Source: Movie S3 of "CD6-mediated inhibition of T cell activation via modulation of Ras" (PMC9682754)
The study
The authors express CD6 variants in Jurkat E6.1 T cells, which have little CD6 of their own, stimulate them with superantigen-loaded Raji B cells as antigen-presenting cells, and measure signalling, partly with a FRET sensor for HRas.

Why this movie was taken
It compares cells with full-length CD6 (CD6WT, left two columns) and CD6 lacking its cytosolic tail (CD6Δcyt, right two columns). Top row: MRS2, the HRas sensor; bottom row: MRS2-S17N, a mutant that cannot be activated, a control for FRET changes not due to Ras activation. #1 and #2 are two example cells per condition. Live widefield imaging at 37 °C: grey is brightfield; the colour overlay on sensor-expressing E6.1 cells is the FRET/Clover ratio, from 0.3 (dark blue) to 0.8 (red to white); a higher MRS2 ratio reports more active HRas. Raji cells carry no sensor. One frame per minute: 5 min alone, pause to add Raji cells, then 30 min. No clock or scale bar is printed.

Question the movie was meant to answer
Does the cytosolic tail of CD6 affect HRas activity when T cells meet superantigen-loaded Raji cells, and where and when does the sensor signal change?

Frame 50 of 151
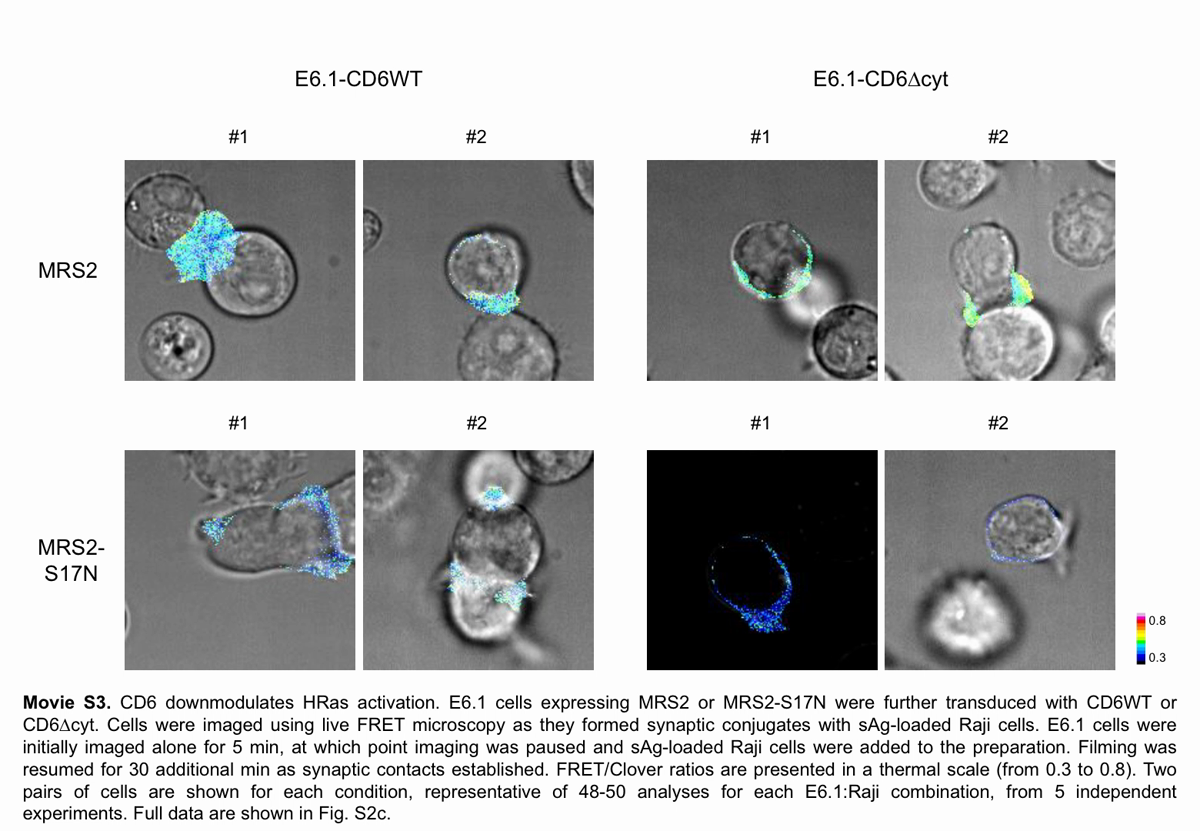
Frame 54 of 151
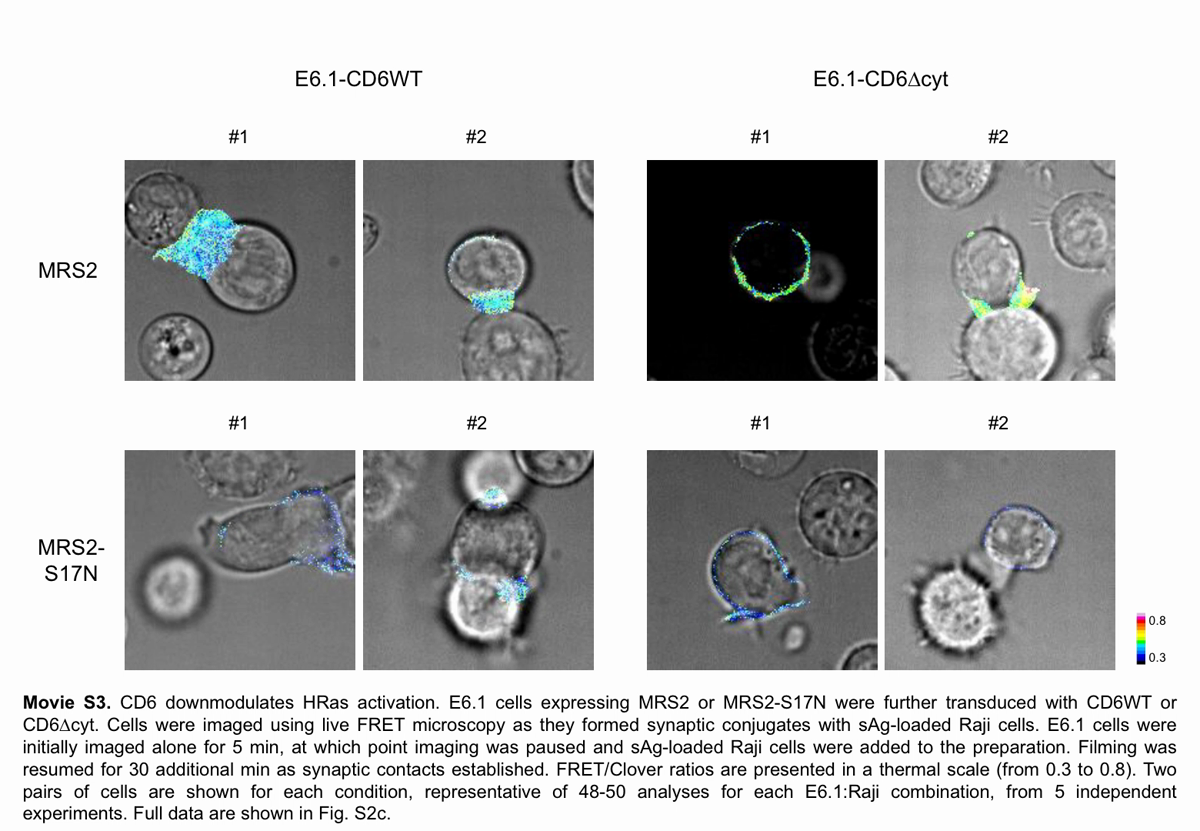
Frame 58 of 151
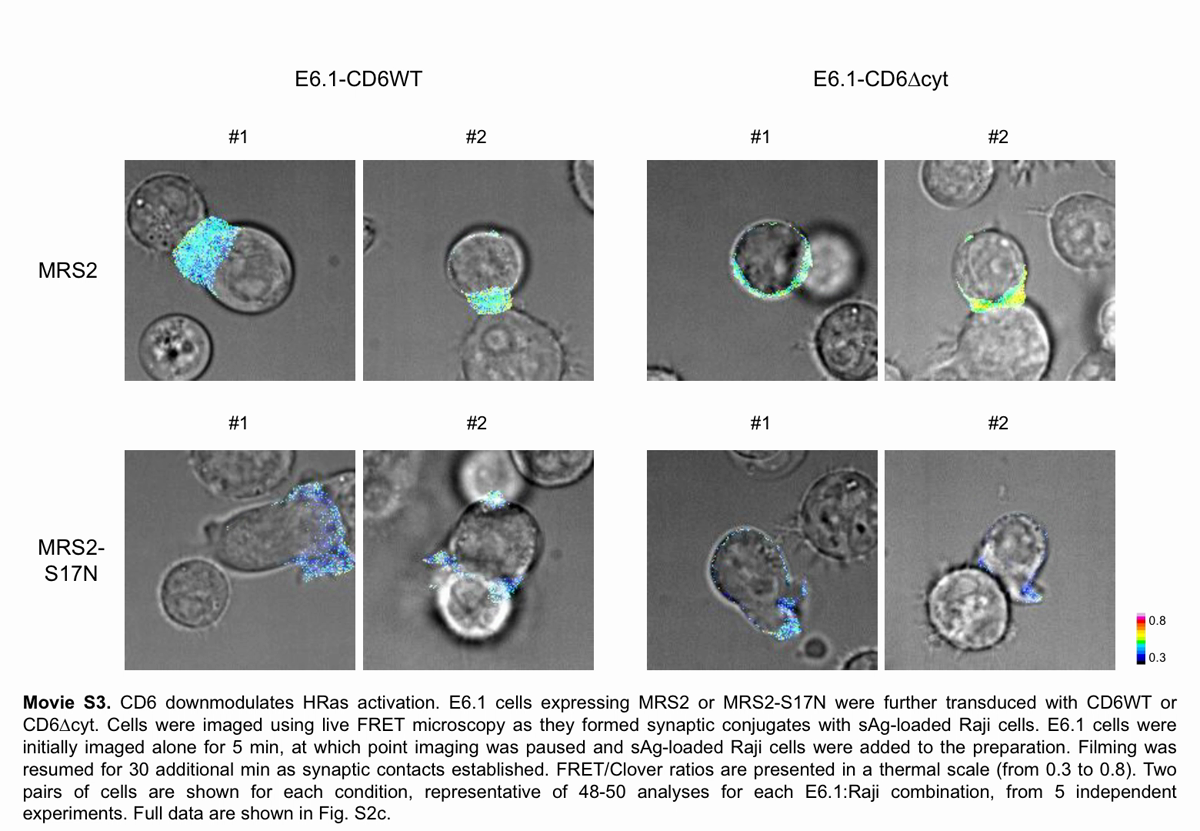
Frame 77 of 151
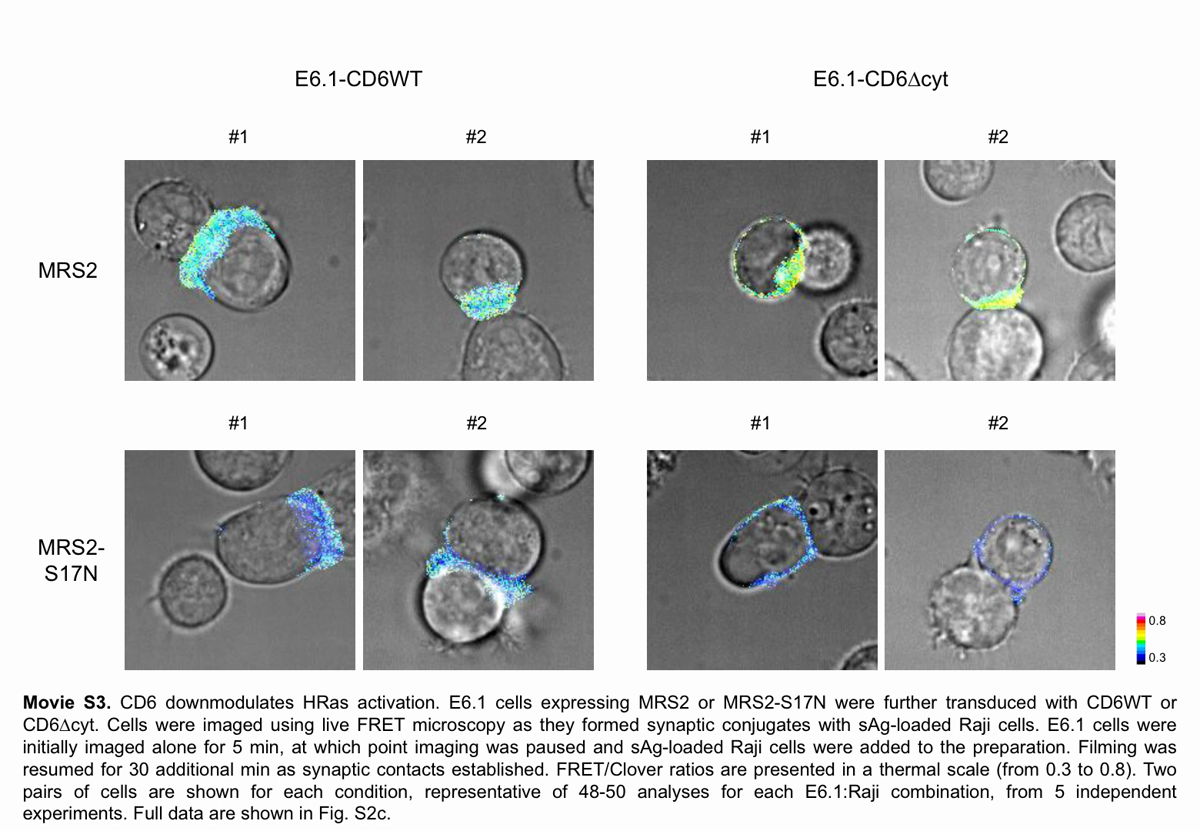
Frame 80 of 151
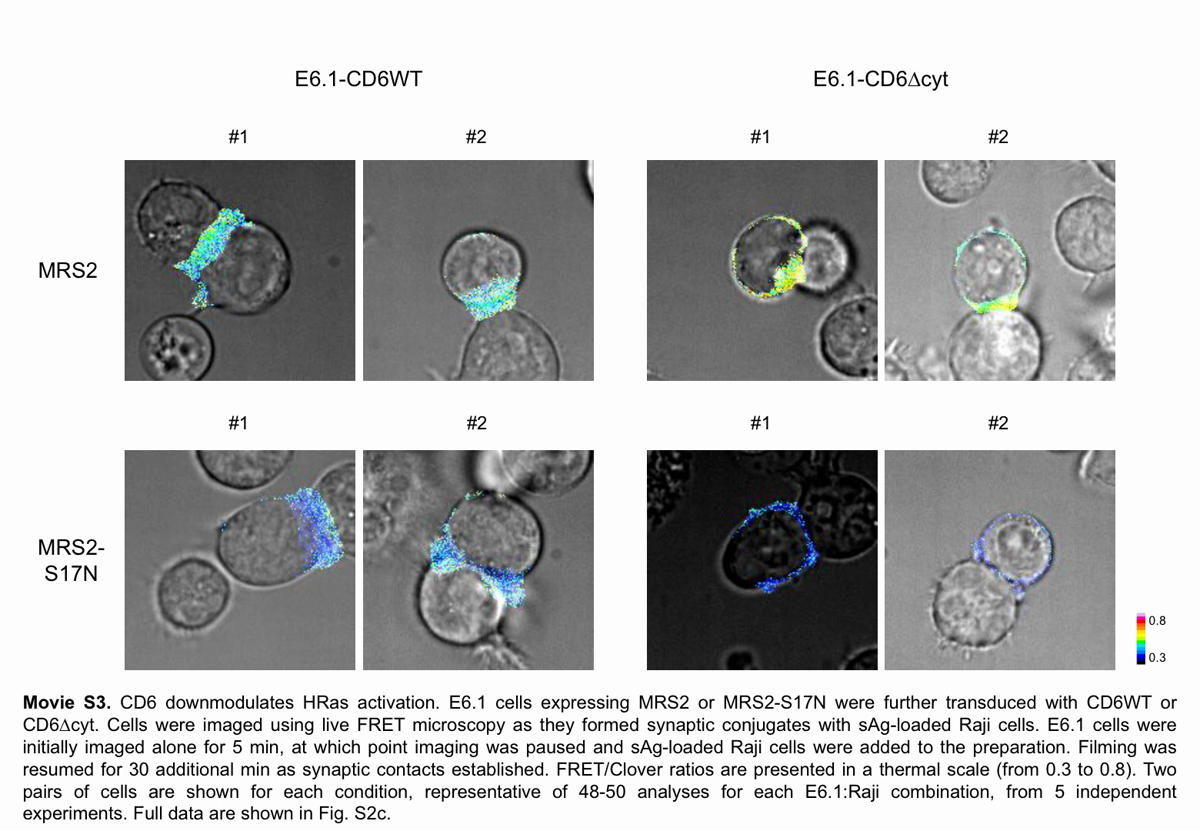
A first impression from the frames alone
Fine Raji-cell processes bridge the gap before the T cell turns toward that Raji cell. Seen: at frames 54-61 the T cell's sensor-rich protrusion points away from the neighbouring Raji cell, whose facing surface carries fine filaments reaching to, or almost to, the T cell. At frame 65 a new sensor-rich tip appears on the side facing that Raji cell, and by frame 69 the T cell presses a broad face against it while the old protrusion is shrinking. Inference: the antigen-presenting cell may start the encounter, with its filopodia delivering the first superantigen or adhesion contact and triggering T-cell repolarisation within one to two minutes. The T cell is usually described as the scanning partner. It is one event, and chance turning is possible.

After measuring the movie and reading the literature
B-cell threads reach T cell before it turns
In one filmed pair, a thin thread that seems to come from the antigen-loaded B cell reaches the T cell one to two minutes before the T cell presses against it, but this order was seen in only 2 of 12 loaded pairs and T cells re-aim this quickly without any partner, so the movie cannot show that the touch caused the turn.

Whether a B-cell thread makes the T cell turn cannot be decided here: the movie has no Raji label, no calcium signal, one focal plane and one image per minute. The one available control, how often T cells re-aim without a partner, goes against needing a trigger.

What is seen is one event. Each image is repeated about four times, and frames 58-61 are a single sample. At 54 the Raji rim carries short hairs. At 58 a straight process runs most or all of the way to the T cell, whose large protrusion points down and away. At 62, a sample the first reader was not shown, a single thread spans the gap and a new sensor-rich tip is already present. At 65 the tip is larger and at 69 there is a broad face. The thread is about 3.5-6 um long. Hand-placed lines exceed empty background at 58 and 62. A second strand and the bent strand at 65 do not, and an automatic search for bridges failed its own control. The old protrusion falls from 825 to 294 pixels by 65 but is 412 at 69, so it does not shrink steadily.

Ownership of the thread is inferred: it is strongest at the Raji end and resembles other hairs there, but T-cell processes can look grey too.

How general is it? By eye, 2 of 12 loaded pairs show the Raji process first, 5 show the T cell's own process first and 5 cannot be read. In Movie S2 the second case is a thick process, not a fine thread. In 1 of 4 unloaded panels, Raji threads reach to or near a T cell for many minutes without a synapse.

The T cell in question changes tip direction by a median of 52 degrees per sample, with 8 of 19 steps above 60 degrees; unstimulated Movie S1 cells exceed 60 degrees in 26 of 69 steps (noisy). The new tip also starts about 6 um from the foot of the full bridge. I therefore favour chance or permissive contact followed by antigen-dependent locking-on.

The S17N sensor cannot report Ras activation, so colour here marks membrane.

The paper shows this cell in Fig. 4a but skips these minutes; Fig. S2 plots only average ratios. The nearest paper opened, a dendritic-cell review, describes active presenting-cell projections and contrasts them with B cells. What is left as new is a small, untested B-cell case.

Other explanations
1. The Raji filament delivers the first superantigen or adhesion signal and triggers the turn (about 15%). For: timing, 2 of 12 loaded pairs with this order, 1 unloaded panel with filaments near or on the T cell but no synapse. Against: 5 of 12 pairs show the T-cell process first; high base turning rate; tip not at the filament foot; cause untested. 
2. The filament belongs to the T cell (about 15%). For: T-cell protrusions can look grey when the overlay is thresholded out or out of focus (S3 dcyt S17N #2, frames 51-55). Against: strongest at the Raji end, like other hairs on that rim, and no earlier contact in the preceding samples that would leave a retraction fibre. 
3. It passes above or below the T cell and never touches (about 5%). One brightfield plane cannot exclude this. 
4. Noise or splicing: not supported; hand-placed lines exceed the null and the structure changes between true samples. The failed automatic search means this is not confirmed by a second measure.

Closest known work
Nearest, opened in part: PMC4780025, review of the dendritic-cell synapse. Same: presenting-cell projections change when a T cell approaches, and microvilli-like structures are the preferred site of T-cell association (it cites Fisher 2008, not opened). Differs: dendritic cells; it says B cells lack such dynamic membrane. Left as new: a Raji B-cell filament before contact, as a sequence in 2 of 12 pairs; not the general idea. 
PMC13078997 (opened in part): filopodial 'firework' dendritic-cell synapses; other cell, and not the first touch. 
PMC3890291 (opened in part): Jurkat with SEE-loaded Raji imaged every 20 s after contact; T-cell lamellipodium; passages read do not describe Raji filaments. 
PMC5731749 (opened in part): Jurkat lamellipodia and filopodia; T-cell side. 
PMC10036606 (opened in part): T-cell microvilli scan targets. 
PMC5404712 (title and abstract opening only): dendritic-cell WASp and T-cell contacts.

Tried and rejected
Automatic bridge search: failed its positive/negative control, so its values for unloaded Raji are not used; unloaded contact remains by eye. Circle fit at frame 43 failed. First protrusion-angle script printed nothing; the second misplaced the cell centre; angles used come only from a check. Hair counting around the rim picked up noise and a neighbouring cell, so no facing-side enrichment is claimed. Frame 50 has black brightfield and hides filament onset. Searches for B-cell filopodia starting T-cell contact gave no direct match; a search on T-cell polarity and turning was not run because the limit was reached.

